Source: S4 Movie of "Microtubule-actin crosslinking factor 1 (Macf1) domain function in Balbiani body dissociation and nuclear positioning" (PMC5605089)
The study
The authors work on zebrafish oocytes and the Balbiani body, a large granule of RNA, protein, mitochondria and ER linked to the animal-vegetal axis of the egg. They ask how the giant cytoskeletal linker Macf1a and the cytoskeleton act on this granule and on nuclear position, using mutants, drugs and imaging.

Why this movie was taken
It is part of the drug tests of the cytoskeleton. Pieces of ovary with mainly stage I oocytes were cultured in low-melt agarose and imaged live by confocal microscopy. Red is MitoTracker, which stains mitochondria and is used here to label the Balbiani body. "Noc" means nocodazole (50 µM), a drug used to depolymerise microtubules; drug exposure began no more than 15-20 min before imaging. A yellow arrow, where drawn, marks the Balbiani body. One panel, 10 frames; the printed clock runs from 0 to 135 min, so about 15 min apart if evenly spaced. The exact fish line and the scale are not given. A separate DMSO control movie exists.

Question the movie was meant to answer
What, if anything, happens to the Balbiani body and to the position of the nucleus during nocodazole treatment?

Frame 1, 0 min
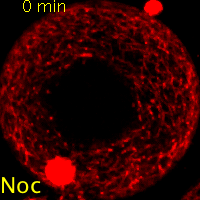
This is a stage I zebrafish oocyte, a cell whose animal-vegetal axis is already set by its Balbiani body. That granule packs mitochondria, ER and RNAs such as germ plasm transcripts into a matrix that, from other work, depends on the prion-like protein Bucky ball. It normally assembles beside the nucleus, moves to the cortex at the future vegetal pole, and later disperses there, leaving its cargo docked. Macf1a, which can bind both actin and microtubules, is needed for that dispersal and for keeping the nucleus central, so nocodazole asks how much of either job rests on microtubules.

At clock zero the Balbiani body is intact: MitoTracker fills a single compact, rounded mass close to the cortex, with only a thin cytoplasmic layer outside it, suggesting late stage I. The nucleus, which excludes the dye, lies near the cell centre, separated from the Balbiani body by cytoplasm. The remaining mitochondria form a mesh of strands and puncta, denser near parts of the cortex. The drug may already have been acting for up to 20 min, so this is not an untreated baseline, and microtubules themselves are not labelled. The bright body outside the oocyte is unidentified, possibly a dying or strongly stained somatic cell.

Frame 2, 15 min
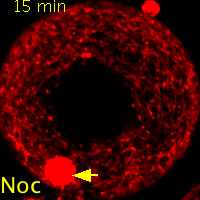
The oocyte holds its organisation through this first interval in nocodazole: the Balbiani body remains one compact mass near the cortex, neither shedding mitochondria visibly nor shifting, and the nucleus stays central. If microtubules are already being lost, neither structure depends on them for support from one quarter hour to the next. The granule's own matrix probably holds its mitochondria together, with actin or other filaments possibly helping to anchor it. MitoTracker is saturated there, though, so rearrangement inside the granule would be hidden.

The scattered mitochondria brighten, but not evenly. From one flank of the granule round to the far side of the nucleus the signal rises by up to about 40%, while the other flank hardly changes and the neighbouring oocyte does not brighten. Mitochondria may be taking up more dye on that side, or a slight tilt may bring more of them into focus. The bright cluster at the nuclear edge and several perinuclear puncta persist almost in place, while finer strands are redrawn, which is not network collapse.

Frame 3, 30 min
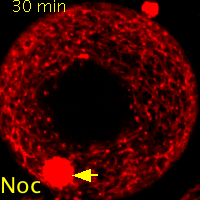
The oocyte still keeps its polarity and nuclear position half an hour into the recording. The Balbiani body, nucleus and perinuclear mitochondria shift slightly together, as expected if the whole cell drifts in the agarose, so the granule has not migrated within the cytoplasm. It remains compact against the cortex, with no visible loosening or spread of mitochondria.

The mitochondrial network is also largely held in place. The perinuclear cluster, individual puncta along the nuclear edge and the mitochondria-poor gaps near the cortex can all be matched across the interval, while finer strands between them bend or reconnect. This favours local remodelling over long-range transport. In the companion DMSO movie the network can be matched just as well over a similar interval, so these mitochondria are probably nearly stationary at this stage even with microtubules present, and their stillness is no sign of a drug effect. Actin, intermediate filaments or crowded cytoplasm may be holding the nucleus and organelles, although drug-resistant microtubules cannot be excluded.

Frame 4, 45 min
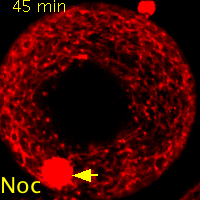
The oocyte keeps both its polarity landmark and its central nucleus through 45 min of recording. The Balbiani body stays compact beside the same stretch of cortex. It shifts only slightly, in the same direction as the nucleus and the puncta along the nuclear edge, so drift of the whole cell still explains the motion. In the outer cytoplasm, mitochondrial strands are rearranged over short distances, but the larger mitochondria-poor gaps and many puncta persist, with no collapse toward the nucleus or cortex.

Steady positions argue against dynamic microtubules pulling or pushing continuously on either structure, provided the drug has worked here. A slow scaffold, probably actin or intermediate filaments, could hold them instead. The test has a limit: Balbiani body dispersal normally accompanies oocyte growth, a far slower process than this recording. An intact granule therefore speaks to its acute stability, not to whether microtubules contribute to its eventual dispersal.

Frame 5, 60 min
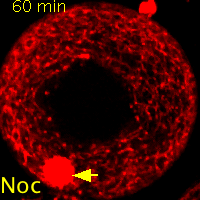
The oocyte moves as one coherent body after an hour of recording, keeping the Balbiani body, nucleus and surrounding mitochondria in register. The row of puncta between the nuclear edge and the granule keeps its spacing, and the ring-shaped and branched mitochondrial strands along the neighbouring cortex can be matched almost one for one. All shift by a similar small amount, along with the granule and the far nuclear edge, so the cell has drifted and the Balbiani body has not slid along its cortex or moved toward the nucleus.

Microtubules are unlabelled here, but in the companion nocodazole movie the Dclk-GFP filaments, which mark them, have largely given way to diffuse signal by this clock time, with filament contrast down by over a third; in DMSO they persist. Microtubule loss is therefore probably well advanced in this oocyte too. An actin or intermediate filament mesh, simple crowding, or the absence of any displacing force could explain why even single mitochondria near the granule stay put. Only fine strands change shape, and the granule shows no new projections or shed mitochondria, so dispersal has not visibly begun.

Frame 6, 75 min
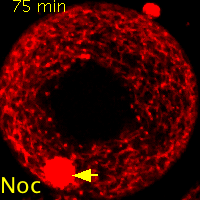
The Balbiani body and nucleus remain fixed relative to each other, while mitochondria along the neighbouring cortex are slightly remodelled. Strands under the cell surface now look like a more continuous band, although the ring-shaped loop beside them keeps an opening of about the same size. Fusion, bending or short-range sliding could do this, perhaps driven by actin or by movements of attached ER. A small focus change could produce part of the same effect.

The remodelling does not reach the granule's anchorage. Puncta along the nuclear edge keep their spacing and shift by about as much as the Balbiani body, again fitting whole-cell drift. A mitochondrial clump at the granule's nucleus-facing rim becomes about a quarter brighter while the cytoplasm beside it hardly changes. The clump was already present and stays in place, so this is not shedding; mitochondria may be gathering there, or it may be coming into focus. The oocyte can rearrange its mitochondria locally without displacing its polarity landmark or nucleus, though which filaments provide that hold remains untested here.

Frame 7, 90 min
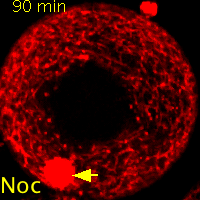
The oocyte still holds its polarity after 90 min of recording. The Balbiani body keeps its compact shape and cortical seat, and the nucleus remains central, with puncta along its edge keeping their arrangement. Shifts are tiny but not quite equal: mitochondria on the side of the nucleus away from the granule move slightly more than those beside it. That probably reflects a small turn or soft deformation of the whole cell, and is too little to indicate nuclear migration.

Local mitochondrial remodelling continues. A fine strand bordering the mitochondria-poor zone next to the nucleus becomes sharper, while the nearby cortical ring and the large perinuclear cluster persist. The strand was already faintly present, so slight bending or a focus change explains it better than new mitochondrial growth. Its survival, with that of its neighbours, weakens the idea of a delayed network collapse, though without a microtubule label the movie cannot show whether the filaments here are gone or drug-resistant.

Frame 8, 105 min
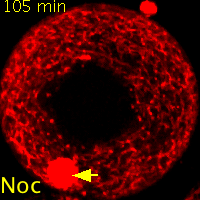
The oocyte turns by about 0.7° as a unit, carrying its polarity axis with it. The Balbiani body moves more than the nucleus, which could be mistaken for sliding along the cortex. Yet mitochondria beside the granule and along the neighbouring cortical band make nearly the same shift, while those across the cell move less and in slightly different directions. That pattern fits a small turn plus drift, in the same sense as the turn suspected at 90 min. The granule therefore keeps its cortical seat, and the nucleus stays central.

At the nuclear edge, mitochondrial pieces that formed a broken arc at 90 min now outline a nearly closed small ring. The strand may be curling or joining end to end, or a slightly different plane may be cutting it; a nearby perinuclear punctum dims and the far flank brightens, so focus has changed somewhat. The same could explain why a mitochondria-poor gap beside the granule looks wider. The granule stays compact, with no sign of shedding, so its acute stability under nocodazole still holds.

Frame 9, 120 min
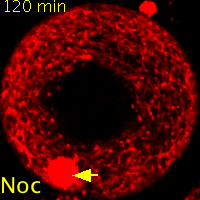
The oocyte keeps its polarity axis and central nucleus through two hours of recording. The Balbiani body remains compact in its cortical seat, with no visible shedding, and shifts by about as much as the puncta along the nearby nuclear edge, so it is not sliding.

The cell turns back by about 0.4°, undoing roughly half of the previous turn. With that turn and drift allowed for, both flanks of the cell lie slightly further in, by well under 1% of its width, so this is a faint narrowing of the whole section and not a bowing of one side. Slight shrinkage or tilt of the cell, or a small focus shift, could produce it. Focus does seem to change: one punctum at the nuclear edge fades as another, already faintly present, sharpens, and specks appear outside the cell.

A gap beside the granule, which seemed to widen at 105 min, becomes indistinct again, so that change was probably mostly focus. The small mitochondrial ring at the nuclear edge persists and looks closed. Other clusters and rings also remain recognisable, giving no sign of delayed collapse under nocodazole.

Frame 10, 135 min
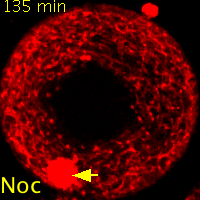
The oocyte ends more than two hours of recording in nocodazole with its polarity axis and central nucleus still in place. The Balbiani body remains compact at the cortex and moves with the neighbouring nuclear-edge puncta, so it has neither slid nor visibly dispersed.

Both flanks, drawn slightly inward at 120 min, recover part of that narrowing while the whole cell drifts a little. Such reversal fits focus change or slight elastic give, and weakens any reading of progressive deformation. The cortical mitochondrial band, the perinuclear cluster and the small ring at the nuclear edge persist.

The companion nocodazole movie shows Dclk-GFP filaments lost well before this time, so if the drug acted alike here, intact microtubules are not needed to hold these positions for an hour or more. The companion DMSO oocyte keeps its granule and nucleus just as steadily. The same study reports that actin disruption, but not microtubule disruption, mimics macf1a loss, and finds cytokeratin enriched in the Balbiani body. Actin and keratin are therefore plausible supports, though neither is labelled here.

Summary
The stage I oocyte stores mitochondria, ER and germ plasm RNAs in its Balbiani body, which marks the future vegetal pole. From other work, Bucky ball builds the granule's amyloid-like matrix [PMC13495786], and Macf1a is needed for its later dispersal and for a central nucleus [PMC2924321]. At 0 min, the granule is already compact and close to the cortex, separated by cytoplasm from a central nucleus. Under nocodazole, both structures hold their places through 135 min. The granule sheds no visible mitochondria; its outline looks about 9% wider as its saturated signal brightens, and a similar widening in DMSO suggests glare more than growth. The cell drifts, turns by up to about 1.3° by 105 min and partly turns back, carrying granule and mitochondria with it. The imaged section also narrows by about 1.5%, as it does in DMSO, so this is probably culture or focus, not the drug. Fine mitochondrial strands bend and reconnect, and by 105 min a small ring is nearly closed at the nuclear edge and then persists, while many puncta and clusters stay recognisable throughout. The scattered mitochondria brighten unevenly. Actin or keratin are plausible but unlabelled supports for this steadiness.

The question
The Balbiani body neither disperses, fragments nor visibly slides along the cortex during nocodazole treatment, and the nucleus stays central. With drift, turn and narrowing removed, the granule stays within about half a percent of the cell diameter of its starting place, and the nucleus shifts by only about 1%, slightly toward the cell centre. Every frame from 15 to 135 min agrees, so there is no lasting or transient loss of position at this time resolution. The DMSO oocyte behaves alike: its granule is equally steady, and its mitochondrial network can be matched just as well between frames. Microtubule loss is not shown in this oocyte, but in the companion nocodazole movie Dclk-GFP filament contrast falls by over a third by 60 min and then stays low, against about 7% over 140 min in DMSO. Intact microtubules are therefore probably not needed to hold these positions for an hour or more. This is one oocyte in one plane, the 0 min frame may follow drug exposure, and dispersal over the slower course of oocyte growth remains untested.

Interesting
First, single mitochondrial puncta along the nuclear edge keep their arrangement from 0 to 135 min, and the DMSO network is about as stable. They could be tethered, trapped in a gel, or simply not being transported at this stage. I am fairly sure of the persistence, but not of the cause. Tracking photoconverted mitochondria in DMSO, nocodazole and latrunculin, with microtubules and actin labelled, would test it.

Second, a bright mitochondrial cluster persists at the nuclear edge, roughly opposite the Balbiani body. The DMSO oocyte also has a bright perinuclear patch across the nucleus from its granule. It could be a polarised perinuclear domain or a chance aggregate. I am sure of its presence, but two cells make its link to polarity a guess. Mapping such clusters in 3D across many oocytes, including *bucky ball* mutants, would test that link.

Third, the scattered mitochondria brighten from the first interval until about 105-120 min, then level off. The signal about doubles from one flank of the granule round to the far side of the nucleus, but rises only 20-30% on the other flank, and the neighbouring oocyte does not brighten. A single rescaling of the display would not do this. DMSO shows similar unevenness after 20 min, with part of the cell rising by about 70% and the rest almost flat, so it is probably not caused by nocodazole. Uneven dye uptake, local membrane potential or slow tilt could explain it; I am confident of the pattern, not the cause. A ratiometric potential dye in full stacks, with an uncoupler, could separate these.

